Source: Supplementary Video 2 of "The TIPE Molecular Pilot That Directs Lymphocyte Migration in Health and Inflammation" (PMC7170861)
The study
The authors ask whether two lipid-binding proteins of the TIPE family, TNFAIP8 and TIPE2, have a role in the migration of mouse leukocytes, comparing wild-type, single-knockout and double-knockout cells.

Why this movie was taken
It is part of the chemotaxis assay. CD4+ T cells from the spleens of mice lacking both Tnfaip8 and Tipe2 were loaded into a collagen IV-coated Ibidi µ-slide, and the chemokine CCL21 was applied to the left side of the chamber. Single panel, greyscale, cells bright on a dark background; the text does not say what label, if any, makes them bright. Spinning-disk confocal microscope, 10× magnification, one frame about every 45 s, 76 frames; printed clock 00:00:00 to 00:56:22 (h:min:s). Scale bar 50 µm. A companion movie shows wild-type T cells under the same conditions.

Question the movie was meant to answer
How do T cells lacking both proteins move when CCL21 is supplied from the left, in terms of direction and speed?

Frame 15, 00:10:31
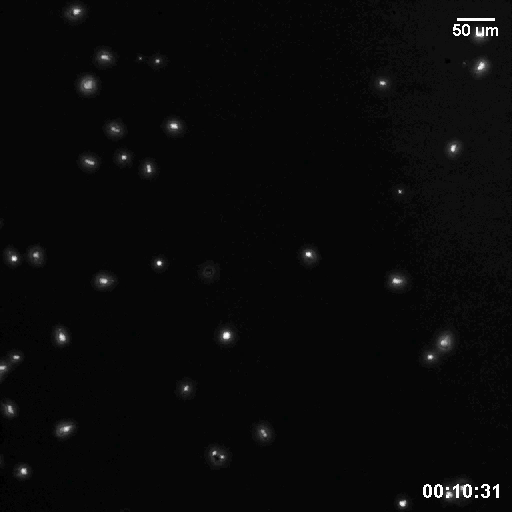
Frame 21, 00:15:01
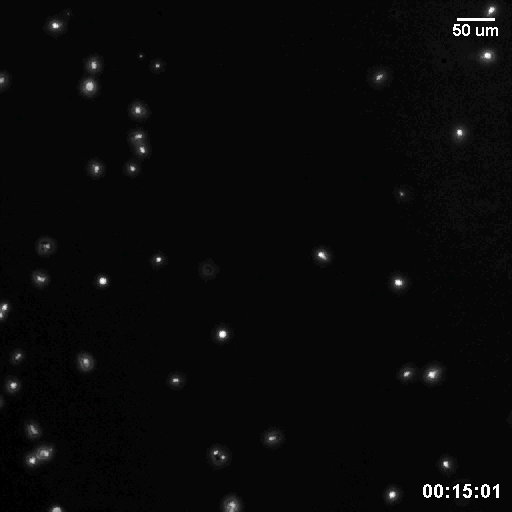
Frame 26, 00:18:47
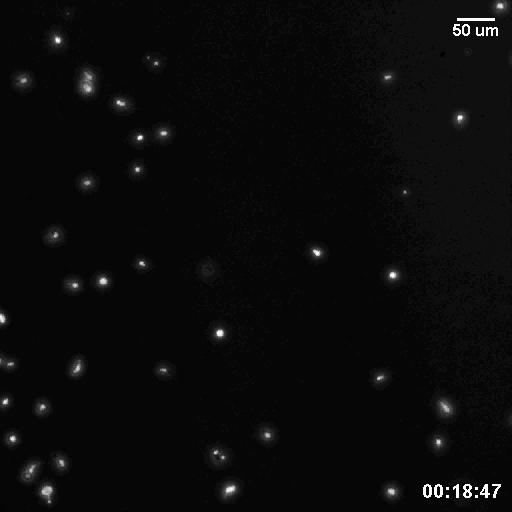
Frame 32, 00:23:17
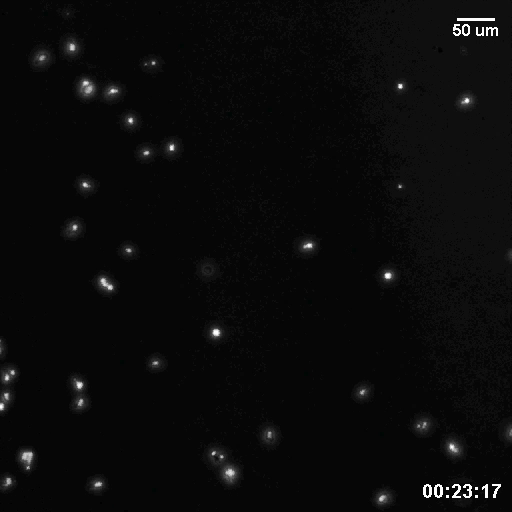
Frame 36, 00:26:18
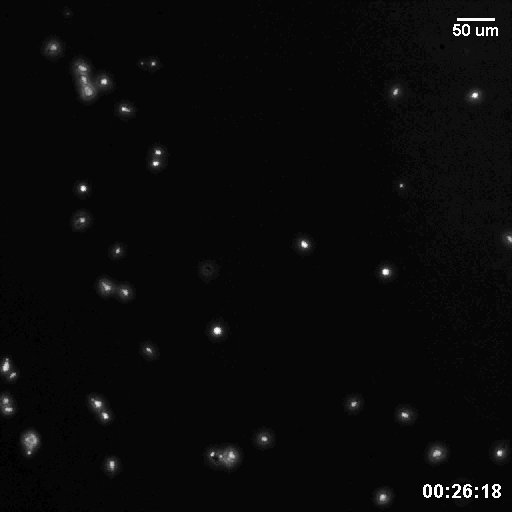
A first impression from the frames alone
One cell probably crosses more than half the field almost straight away from CCL21. Seen: the notes describe an outward runner, a splitting partner, a crawler at the ring-like cell and a central outward runner as separate events, but the sheets join them into one probable track. Read by eye against the scale bar, it covers roughly 350-380 µm outward in about 47 min, net about 8 µm/min despite one pause beside another cell. From frame 41 to the end it gains about 200 µm outward with little sideways movement. Inference: that is much straighter than expected in a population with almost no net drift. It may be a long-persistence walker that ignores CCL21, or a cell reading the gradient with reversed sign. Repulsion by high chemokine has been reported for T cells with some chemokines; nothing here shows it is at work. Pooling such runs with source-ward runs could produce near-zero mean drift even if some single cells steer well.

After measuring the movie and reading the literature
One mutant T cell runs straight away
One of 17 T cells that could be followed for 47 minutes travelled about 380 µm nearly straight away from the chemokine side, most likely as an unusually persistent wanderer, although a single film cannot exclude that it was steering away.

What would settle the cause, uniform CCL21 and a source on the other side, cannot be done with this film. One control I first relied on has also failed. What remains is one well-tracked cell and a likely but unproven reading.

T cells lacking TNFAIP8 and TIPE2 should wander without regard to CCL21 on the left. One cell appears at that edge and moves 383 µm outward and 17 µm sideways in 47 minutes. It is the farthest-moving and straightest of 17 mutant cells followed that long, with net over path 0.92 against 0.76 for the next. It passes a brighter compact cell at frames 29-33 and pauses for about seven minutes; the two keep their different brightness, so a swap is unlikely. Even from frame 33 alone it covers 236 µm outward. Static debris does not follow it. The observation is confirmed.

A population with a single persistence time never produced this run in 72,000 simulated walks. But these cells differ. Resampling the other cells with their own habits gives such a run in some direction in 16-29% of simulated sets of 17, though outward in only 2-4%. Mixing pieces from different cells makes it rarer still. Long source-ward runs occur beside it: two contact-free cells cover 277 µm in 56 minutes and 241 µm in 44, and a third 191 µm in 27 minutes before it enters a clump. None matches the runner in length and straightness. Cells at the left edge can also stay in view only by moving outward. A persistent walker is my best account, at about 60%.

No wild-type cell went beyond 169 µm outward, but none of those long-tracked came within 60 px of the source edge, so that comparison says little. Of the mutant tracks, 8 of 34 point strongly source-ward and 3 of 34 strongly outward.

The source paper plots single mutant cells with directionality near -1 and a mean near zero, but nothing so long. Without chemokine its mutant cells average about -0.4, so outward travel alone does not show repulsion by CCL21. Its pseudopod data would predict less persistence in mutants, not more. The nearest published result is lasting variation in T-cell speed and persistence.

One lead stays open. Mutant cells far from the source drift towards it, while near ones do not; the slope is borderline and comes from one film. A comparable reversal was reported in mixed CCL19 and CCL21 gradients. It merits re-analysis of the authors' tracks, not a claim.

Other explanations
(a) This cell reads CCL21 with reversed sign or is repelled: about 14%. FOR: outward in every 4-frame step; straightest of 17; outward-specific null 0.02-0.04. AGAINST: n = 1; in the film 8 of 34 DKO tracks point strongly source-ward (>0.8) and 3 of 34 strongly outward; published DKO cells without added chemokine average about -0.4, so outward motion does not need CCL21. (b) Position-dependent response: about 13%. FOR: DKO mean x-velocity +0.63, +0.57, -1.43, -1.80 µm/min from left to right; slope -0.50 per 100 µm, CI -0.91 to -0.04; -0.47 without the runner; WT slope +0.16, y axis near zero. The clean source-ward runs start in the centre or far half. AGAINST: post hoc, one film; the two left bins each include zero (-0.79 to 1.87 and -1.21 to 2.32); an isotropic finite-field null spans -0.48 to +0.52. (c) Chamber bias or slow flow: about 8%; the negative no-chemokine mean hints at it, but static debris does not drift and other cells run the opposite way. (d) Identity swap: about 3%. The remaining 2% is unassigned.

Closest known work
Nearest: PMC7237209 (opened, passages): T cells in zebrafish differ lastingly in speed and turning, and faster cells are more persistent; same kind of walker, but in vivo, normal cells and no gradient. PMC7170861 (source, opened): individual DKO cells near -1 are plotted; no long run or per-cell persistence. PMC3064588 (opened, passages): human T cells migrate away from a CCL19 gradient in uniform CCL21, and in superimposed gradients are repelled in the high region and attracted in the low one; resembles rival (b), but here only CCL21 was added and the cells are mutant. PMC8033042 (opened, passages): human T cells in a CCL19 gradient perform a biased random walk, largely chemokinetic. PMC10562802 (opened, passages): naive T cells chemotax long range to CCL21. PMC8695405 (opened, passages): TIPE proteins in lung T-cell deployment; no single-cell runs in the passages read. PMC4732661 (search result only): S1P fugetaxis of T-ALL blasts. Left as new: one TIPE-deficient cell, in one film, with an exceptionally long outward run.

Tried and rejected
Withdrawn: the 316 µm mirror run (identity lost in a clump) and the 0.99 straightness (unequal spans, corrected). Identity swap and stage drift: unlikely. Homogeneous persistent walk: 0 of 72,000, but the cells are plainly heterogeneous. Parametric heterogeneous simulation (any direction 0.87, outward 0.23 for 36 cells): set aside as over-dispersed by noisy per-cell fits. Block bootstrap mixing pieces of different cells: 0.006-0.036 any direction for 17 cells, 0.012-0.075 for 36, outward at most 0.006; this goes against my reading, but it destroys lasting cell differences. Dropping the mirror track and the second source-ward cell barely changes the cell-level null: 0.22-0.25 any direction, 0.02-0.04 outward for 17 cells; long tracks only: 0.16 and 0.02. The WT straight runs (up to 334 µm) have close contacts and unchecked identity; the longest contact-free stretch is 222 µm.

